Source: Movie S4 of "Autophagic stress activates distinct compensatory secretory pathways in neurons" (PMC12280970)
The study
The authors culture neurons carrying Parkinson's disease-associated mutations that make the kinase LRRK2 hyperactive, and compare the material they release, including extracellular vesicles, with that of control neurons.

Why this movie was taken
It is the mutant example, paired with a control movie (Movie S3). The caption says only "hyperactive LRRK2 neuron"; the text indicates a primary mouse cortical neuron with LRRK2 G2019S. It expresses CD63, a tetraspanin commonly used as an exosome marker, tagged with pHluorin, a pH-sensitive GFP that is quenched in acidic compartments such as the multivesicular body and visible once exposed to the neutral exterior. Live TIRF microscopy, which favours signal near the coverslip-facing cell surface. Single panel in grey, apparently inverted (darker = more signal). Cyan and yellow circles were added by the authors to mark spots they scored, the colours being two classes sorted by duration. One frame every 5 s; printed clock 00:00 to 09:55 min, trimmed from a 20 min recording. Scale bar 5 µm.

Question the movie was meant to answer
Where, how often and for how long does CD63-pHluorin signal change at the surface of this neuron?

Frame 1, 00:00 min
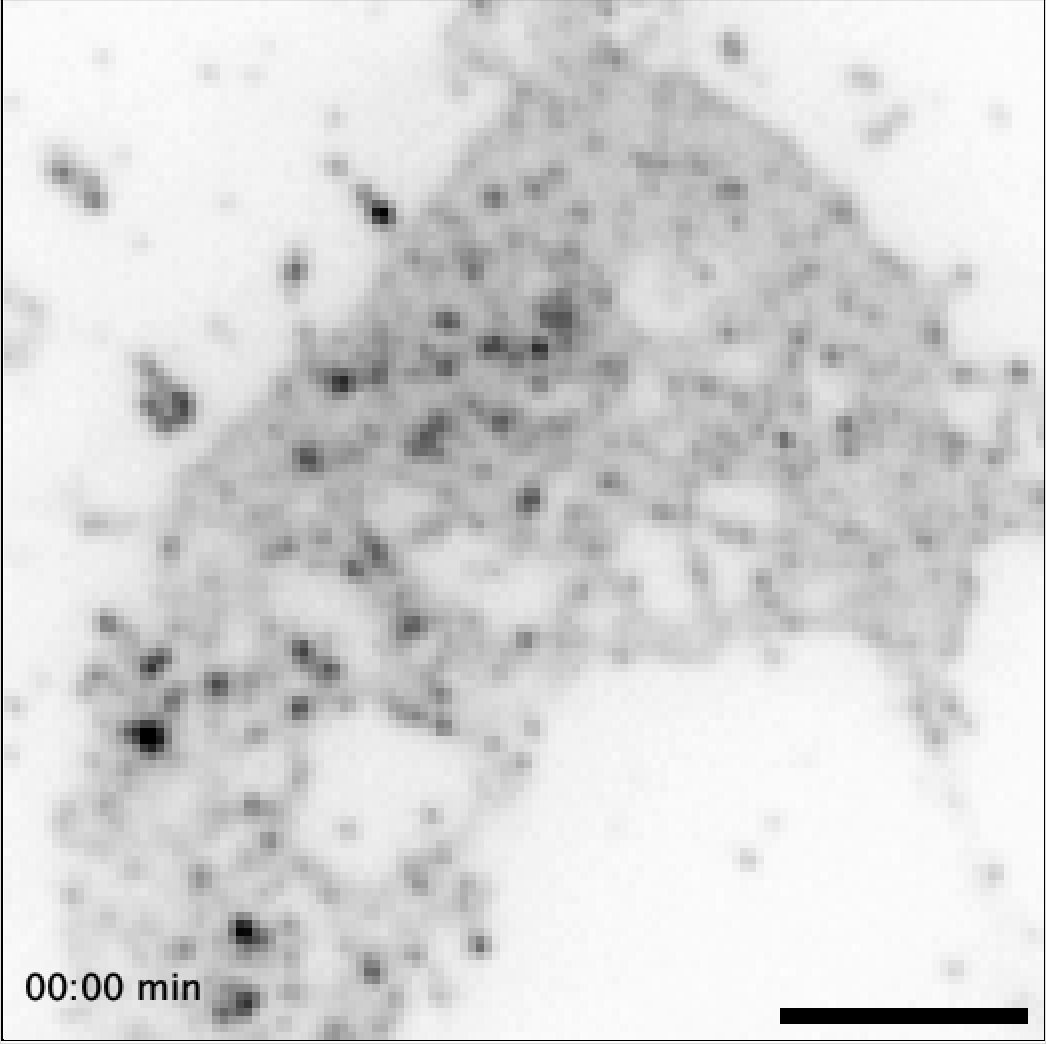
This cortical neuron carries CD63 both in its plasma membrane and in late endosomes called multivesicular bodies (MVBs), whose lumens hold small vesicles. An MVB can fuse with a lysosome, which degrades its contents, or with the plasma membrane, which releases the vesicles as exosomes. CD63-pHluorin stays dark in the acidic MVB and lights up when a fusion pore lets the lumen neutralise, so a fusion should appear as a sudden spot. The spot then fades as CD63 spreads into the membrane, vesicles drift off or the compartment is retrieved and reacidified; it persists if vesicles stay attached or the compartment stays open. LRRK2 phosphorylates Rab GTPases that direct endolysosomal traffic, so the hyperactive G2019S kinase could plausibly shift this balance.

At the start, the neuron already has CD63 at its surface: a diffuse signal outlines its adherent underside, and the pale gaps are probably places where the membrane lifts off the coverslip. Many puncta stand out, the strongest in the upper-left part of the footprint and the lower lobe. They may be past fusions, retained vesicles, CD63 clusters or endosomes that are not acidic; one frame cannot tell. Puncta outside the footprint could be deposited vesicles or fragments of thin processes. No event is marked yet.

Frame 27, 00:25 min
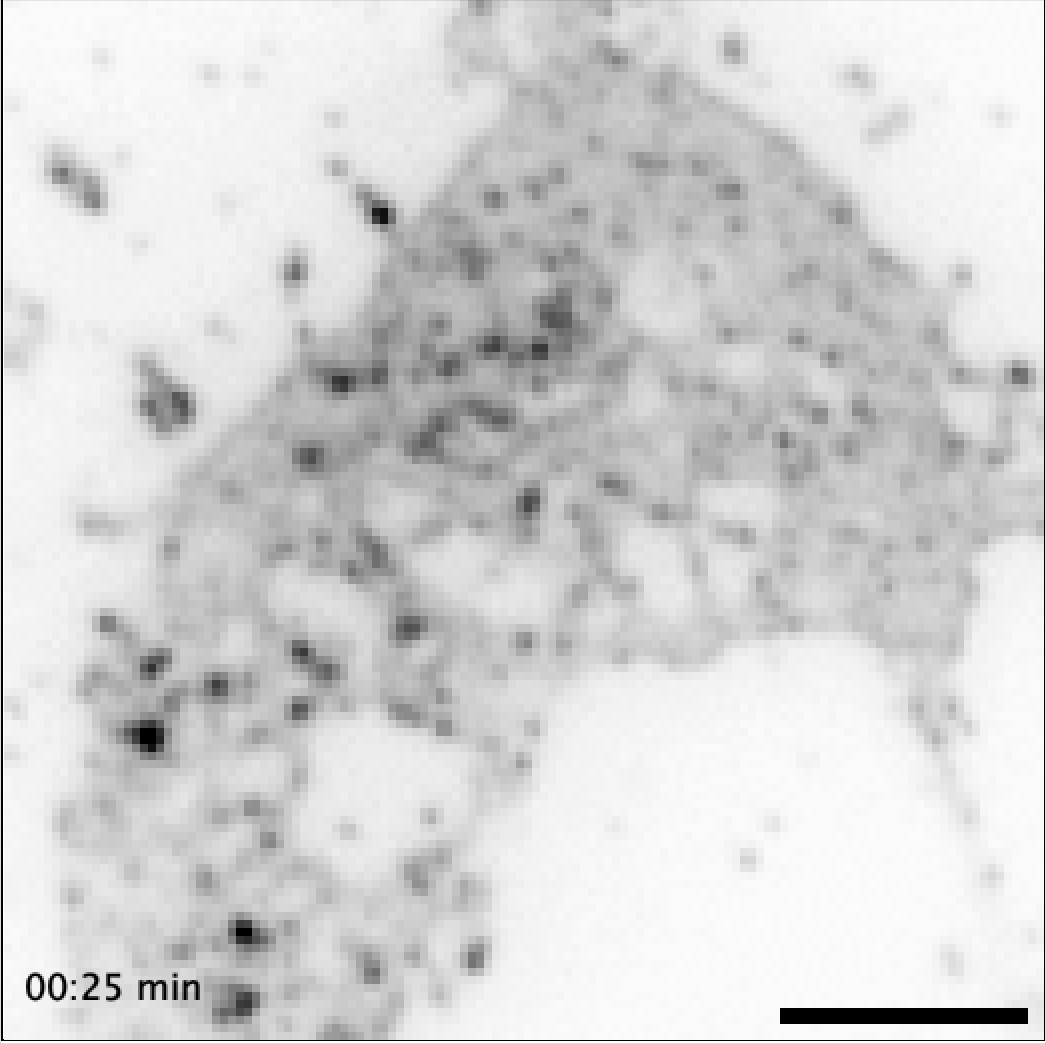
The authors mark no event on this neuron in these 25 s, and no new compact CD63 spot appears inside the footprint. The strongest CD63 puncta, in the upper-left footprint and lower lobe, hold their place and intensity, as do most of those outside the cell. They are therefore not brief fusion flashes, which fits retained vesicles, stable CD63 clusters or compartments that stay neutral, though their origin remains unseen.

The clearest change is at the free edge of the lower lobe. One punctum there brightens at 00:05, falls to about half by 00:15, and is bright again at 00:25, displaced by about 0.5 µm. Two small fusions could do this, but the displacement and the free edge favour a moving compartment or a membrane tip dipping into the TIRF field.

In the upper-left cluster, one punctum drops abruptly between 00:05 and 00:10, too quickly for a gradual decline; reacidification, departure or fast dispersal would all fit. Just below it, separate puncta give way to a curved band of CD63, through local lifting beside it or crowding along a ridge of contact.

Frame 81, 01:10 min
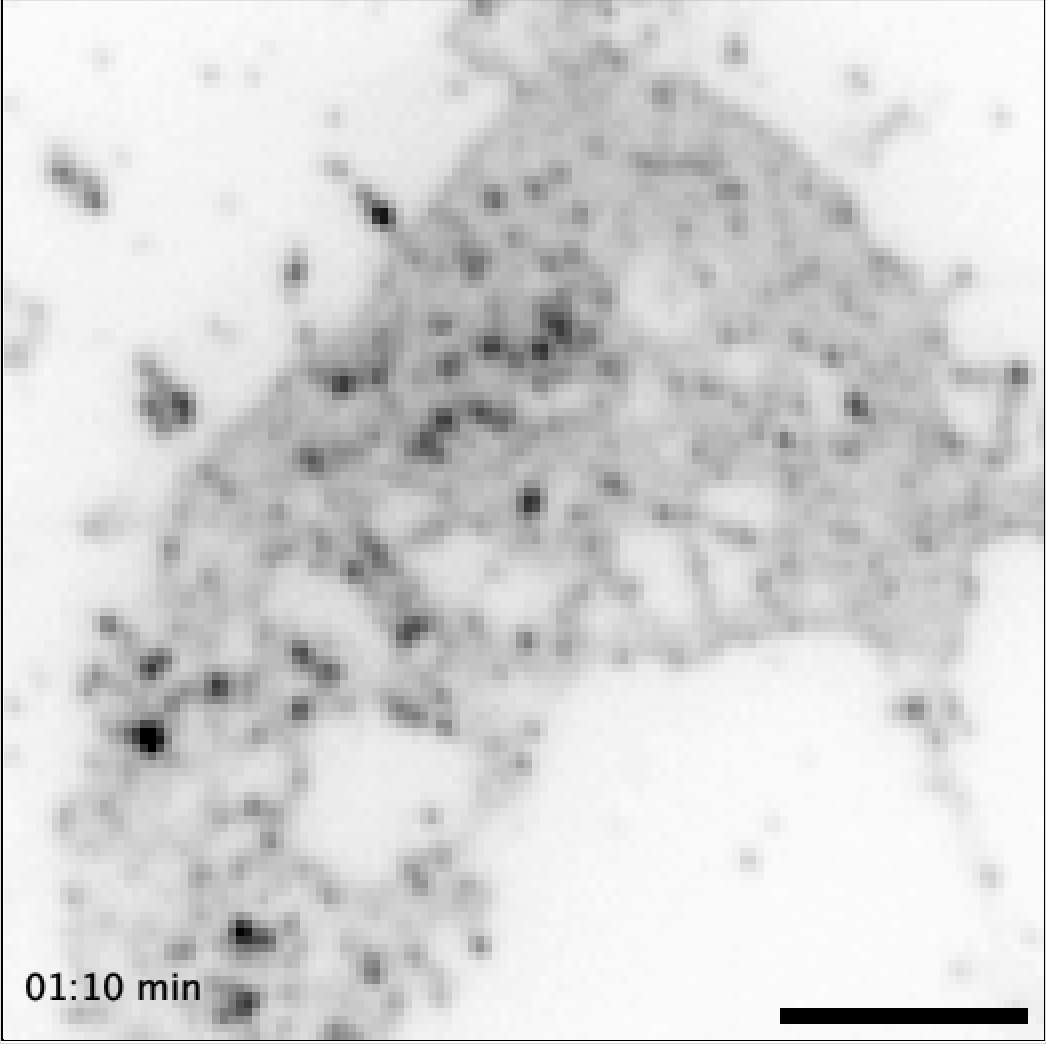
Two places on this neuron gain CD63 signal abruptly, the first changes here that resemble MVB fusion. At the edge of a pale gap in the right part of the footprint, two neighbouring puncta at 00:55 are replaced at 01:00 by one compact spot nearly twice as bright. Near the base of the thin lower-right process, another spot strengthens in the same 5 s. Stable puncta elsewhere do not brighten together, arguing against a focus shift. A pore neutralising an acidic lumen would explain such onsets. On the right, however, the total CD63 signal around the gap hardly changes, so existing puncta drawing together at the moving edge of the gap fit at least as well. The process spot has no such partner; fusion, a neutral compartment arriving or the process pressing down remain open. Both spots are still present at 01:10. The authors have circled neither, so both remain candidates.

The curved CD63 band in the upper-left cluster persists, and the membrane beneath it is about as pale as before, so this contact pattern is stable for tens of seconds. The strongest older puncta still hold their place.

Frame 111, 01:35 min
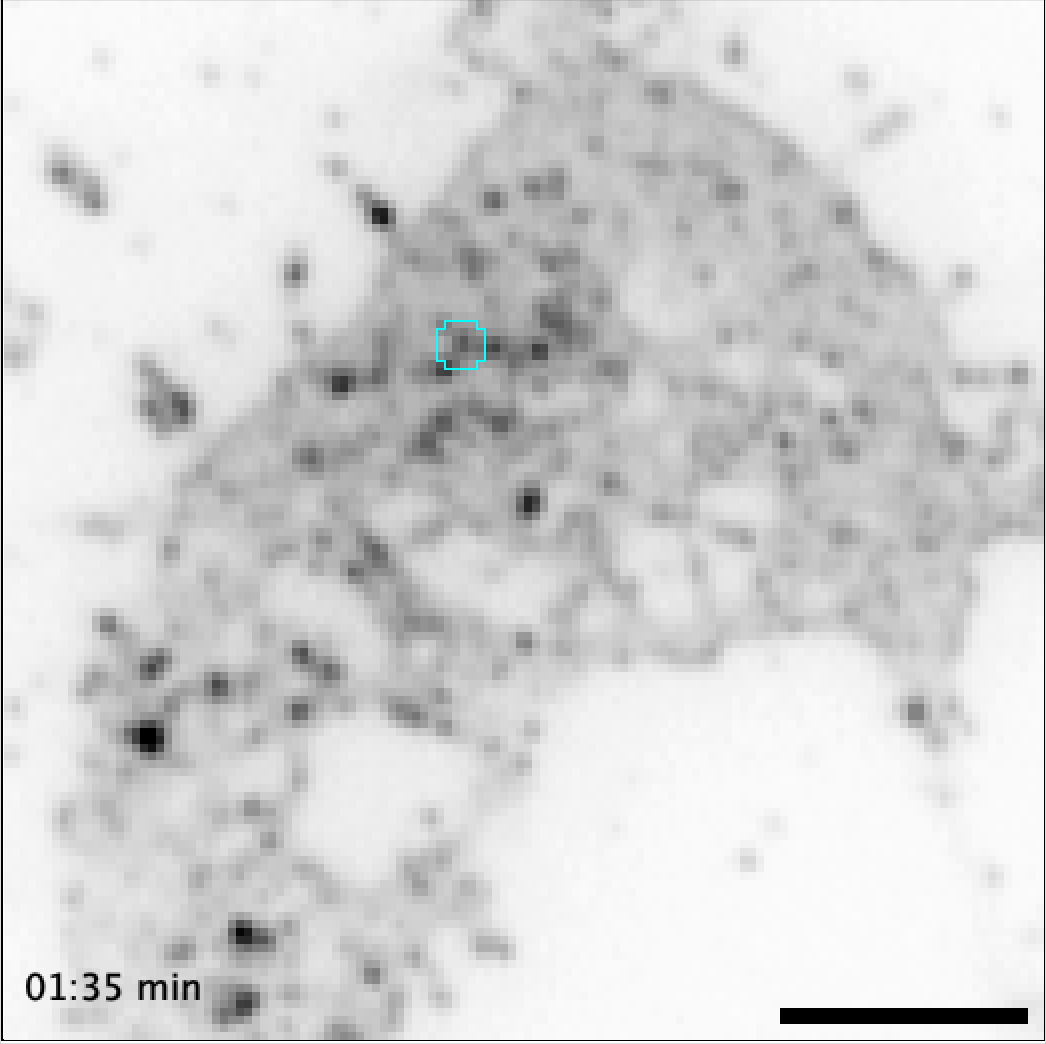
The authors now score their first event on this neuron, circled in the upper-left CD63 cluster from 01:25. The spot is small but its onset is abrupt: CD63 there rises by nearly half between 01:20 and 01:25, then holds that level through 01:35, while the membrane around it stays unchanged. A small MVB opening and staying open would give this step, and so would a neutral compartment arriving from deeper in the cell. No halo is seen, but CD63 spreading in the membrane could be missed in the 5 s between frames.

The uncircled candidate at the right-hand pale gap stays compact until 01:25. At 01:30 it gives way to two fainter puncta as the gap narrows, with little change in the total CD63 signal around the gap. Separation of puncta at a moving contact edge therefore explains the loss better than emptying of an MVB. The spot at the lower-right process persists.

At the free edge of the lower lobe, a second punctum appears abruptly at 01:35 beside an older one; it too could be a fusion or a membrane tip touching down. A punctum near the central gaps fades from about 01:20 as the nearby pale area is reshaped, so local lifting may explain that loss.

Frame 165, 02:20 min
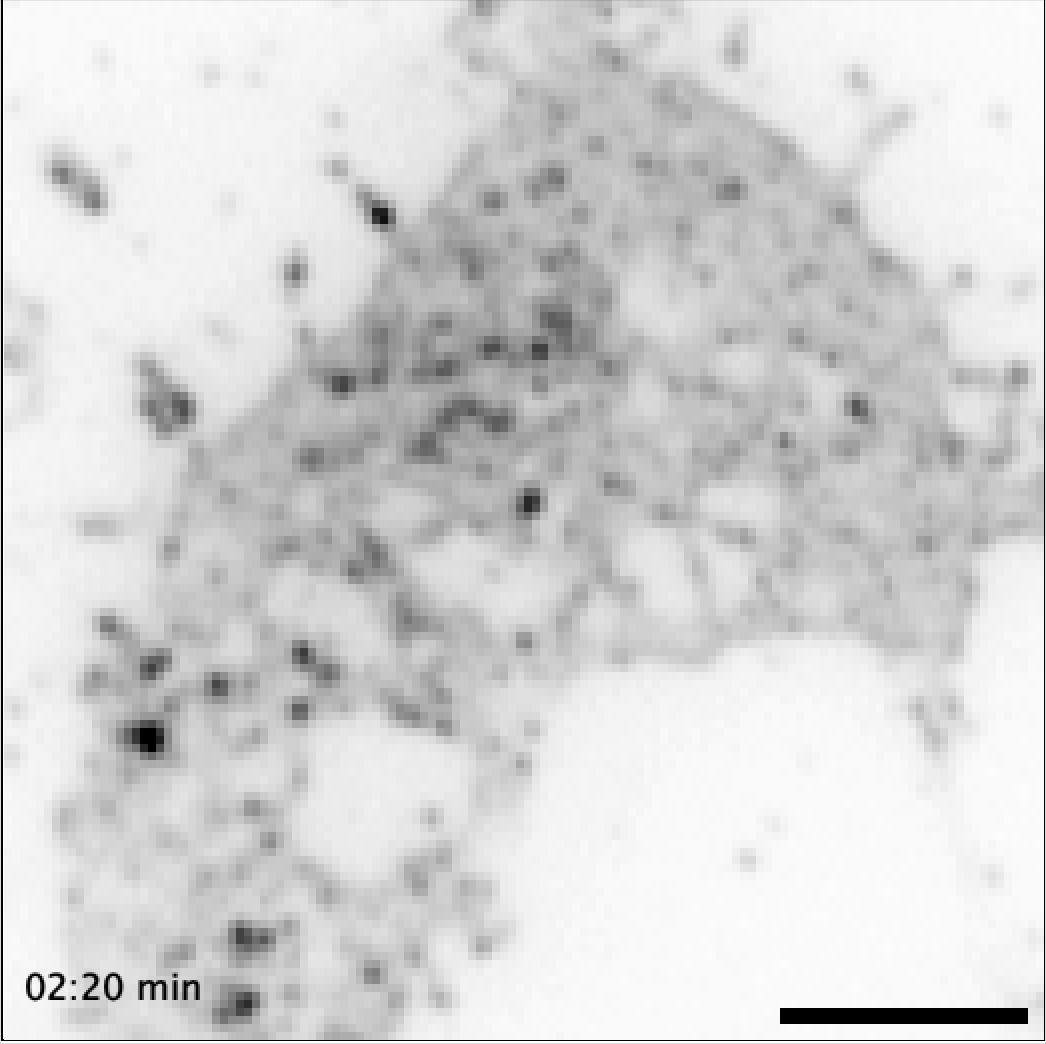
The first scored event on this neuron ends as abruptly as it began: its CD63 punctum is lost between 01:35 and 01:40, after about 15 s at a steady level. Rapid closure with reacidification, or departure from the TIRF field, would give such an end; a single slow dispersal would not.

The spot at the base of the lower-right process strengthens slowly until about 02:00, stays bright through 02:10, then falls to faint remnants by 02:15. Its CD63 was visible for over a minute before that rapid loss, so slow leakage into the membrane cannot account for it; retrieval with reacidification, or detachment or movement of the compartment, would fit better.

At the right-hand pale gap, two puncta present at 02:15 give way at 02:20 to one compact dark spot, with little change in the total CD63 signal around the gap. This repeats the behaviour seen at 01:00 and again looks more like puncta meeting at a moving contact edge than a new fusion, though a small one could be hidden. It is not circled.

At the upper-right edge, a thin process is more clearly joined to the neuron than before, probably because it settled onto the coverslip.

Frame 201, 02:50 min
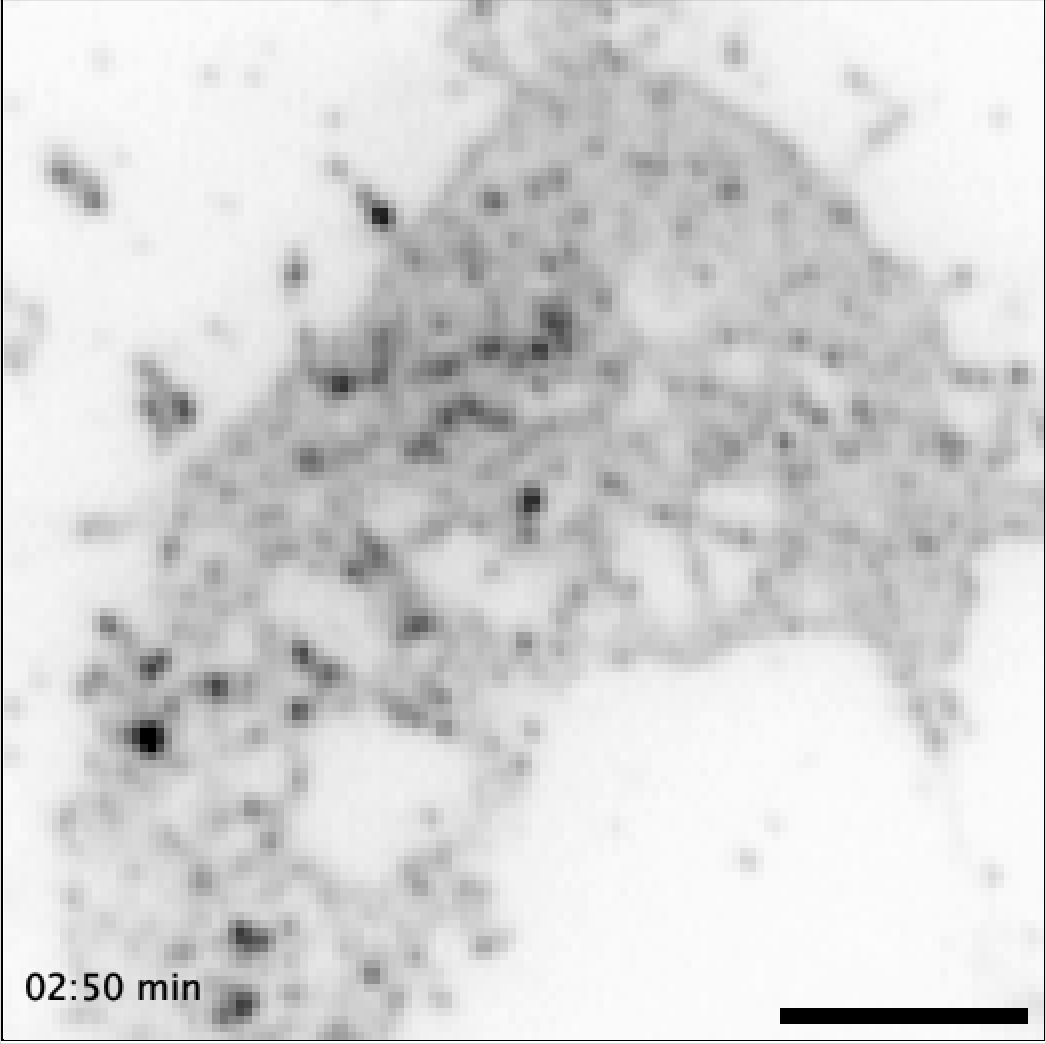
The candidate on the right side of this neuron proves very brief: the compact CD63 spot of 02:20 is replaced by two fainter puncta at 02:25. Beside it lies the same pale gap as before, which keeps shifting, and puncta come and go along its margin through 02:50. The total signal around the gap shows no lasting gain or loss when the spot forms and splits, so CD63 on membrane moving against the coverslip explains this better than release from an MVB; a small, brief fusion is not excluded. The authors mark no event in this interval.

At the free edge of the lower lobe, the newer punctum brightens sharply at 02:30 and is faint again by 02:45, without being marked. A membrane tip dipping toward the coverslip or a brief fusion could both produce it.

A punctum at the edge of the central-left pale gap strengthens over about 15 s, becoming compact by 02:45. That slower rise fits CD63 clustering or closer membrane contact better than sudden neutralisation. The strong punctum above the central gap fluctuates without disappearing, and the main upper-left and lower-lobe puncta persist, so most bright CD63 here is still a long-lived surface or near-surface pool.

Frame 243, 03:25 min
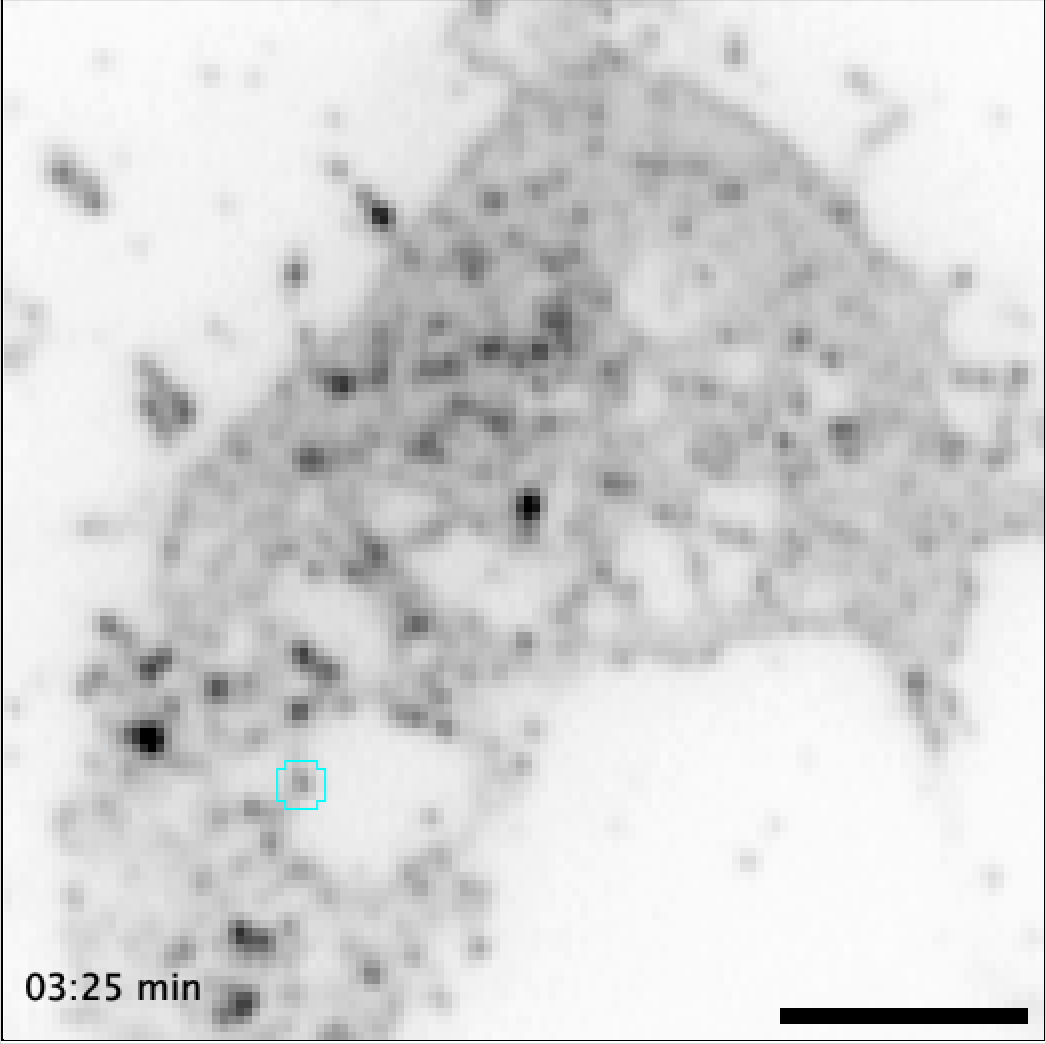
The authors score a second event on this neuron, at the left margin of the large pale gap in the lower lobe. CD63 there switches on between 03:15 and 03:20: faint signal on a strand of membrane becomes a compact, modest punctum about 40% brighter, then holds level. The margin of the gap does not move and the nearby membrane does not brighten, so settling of the membrane is a poor explanation. An MVB opening a pore, or a neutral compartment arriving in one step, would fit.

Stronger changes are unmarked. At the base of the lower-right process, CD63 returns near the spot lost by 02:15, rising from about 03:00, strongest at 03:05 and weaker but present at 03:25. Such recurrence suggests a favoured fusion site, a compartment that reopens, or a neutral one or the process itself moving in and out of the TIRF field.

In the right part of the footprint, one punctum darkens at 03:05 and fades over 5 to 15 s, while another across the pale gap is strong by 03:20 and persists. Both lie on the rim of the gap, which changes shape meanwhile, so local adhesion probably contributes.

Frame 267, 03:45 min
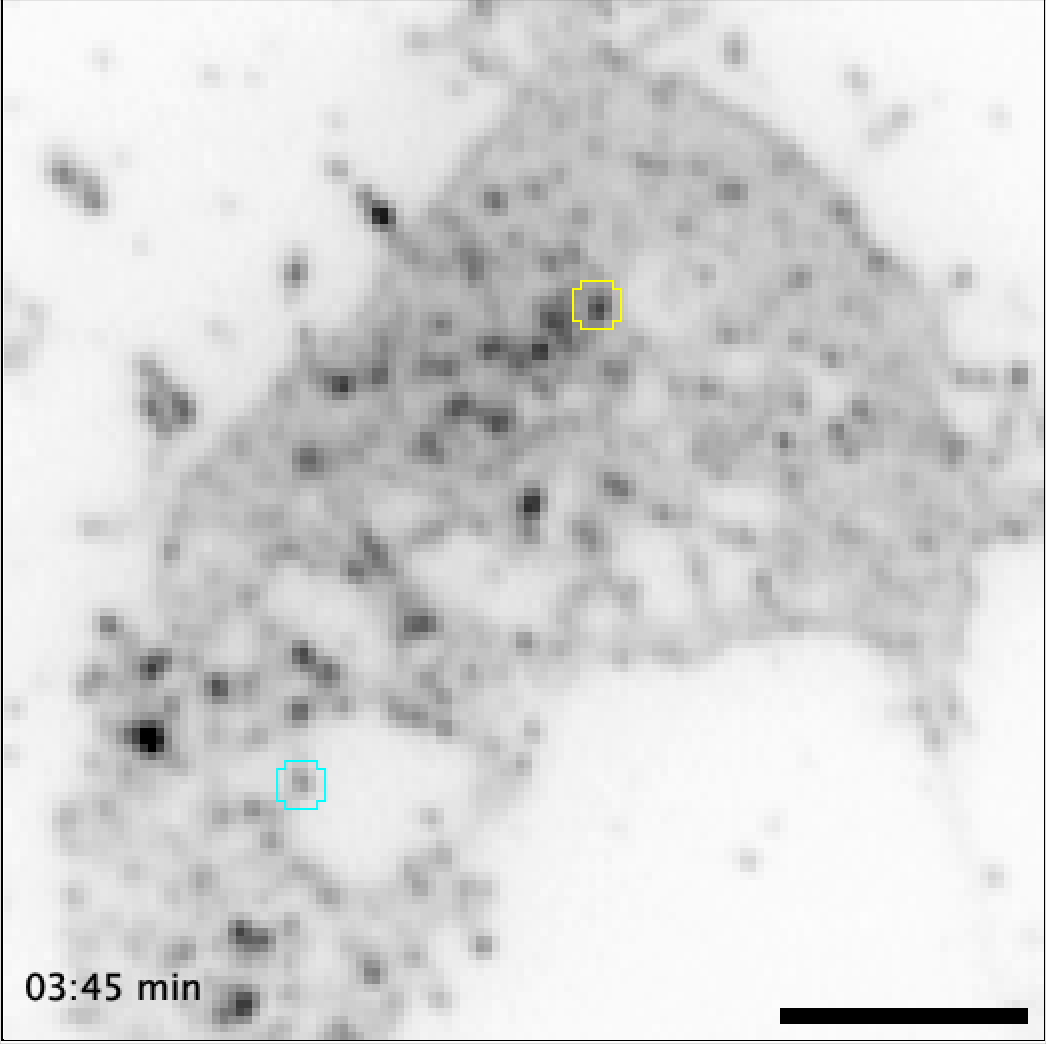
The neuron shows the strongest event the authors have scored so far. At the edge of the upper-left CD63 cluster, beside a round pale patch, faint signal becomes a compact dark punctum between 03:35 and 03:40 and is slightly stronger at 03:45, while the adjacent older puncta barely change. An MVB lumen neutralising through a fusion pore would explain this onset, though a neutral compartment arriving from deeper in the cell could look the same. The pale patch keeps its size and paleness, so membrane settling onto the coverslip is unlikely to be the cause. This event belongs to the authors' other duration class, but its own duration is still unknown.

The scored spot at the lower-lobe gap stays weak and steady for at least 25 s, without visible dispersal.

Two unmarked sites lose CD63 signal. The returning spot at the lower-right process is largely gone by 03:40, so this episode was shorter than its first. The right-hand punctum gives way by 03:45 to two fainter ones on the rim of the gap, as at 01:30, again pointing to puncta moving with the contact edge.

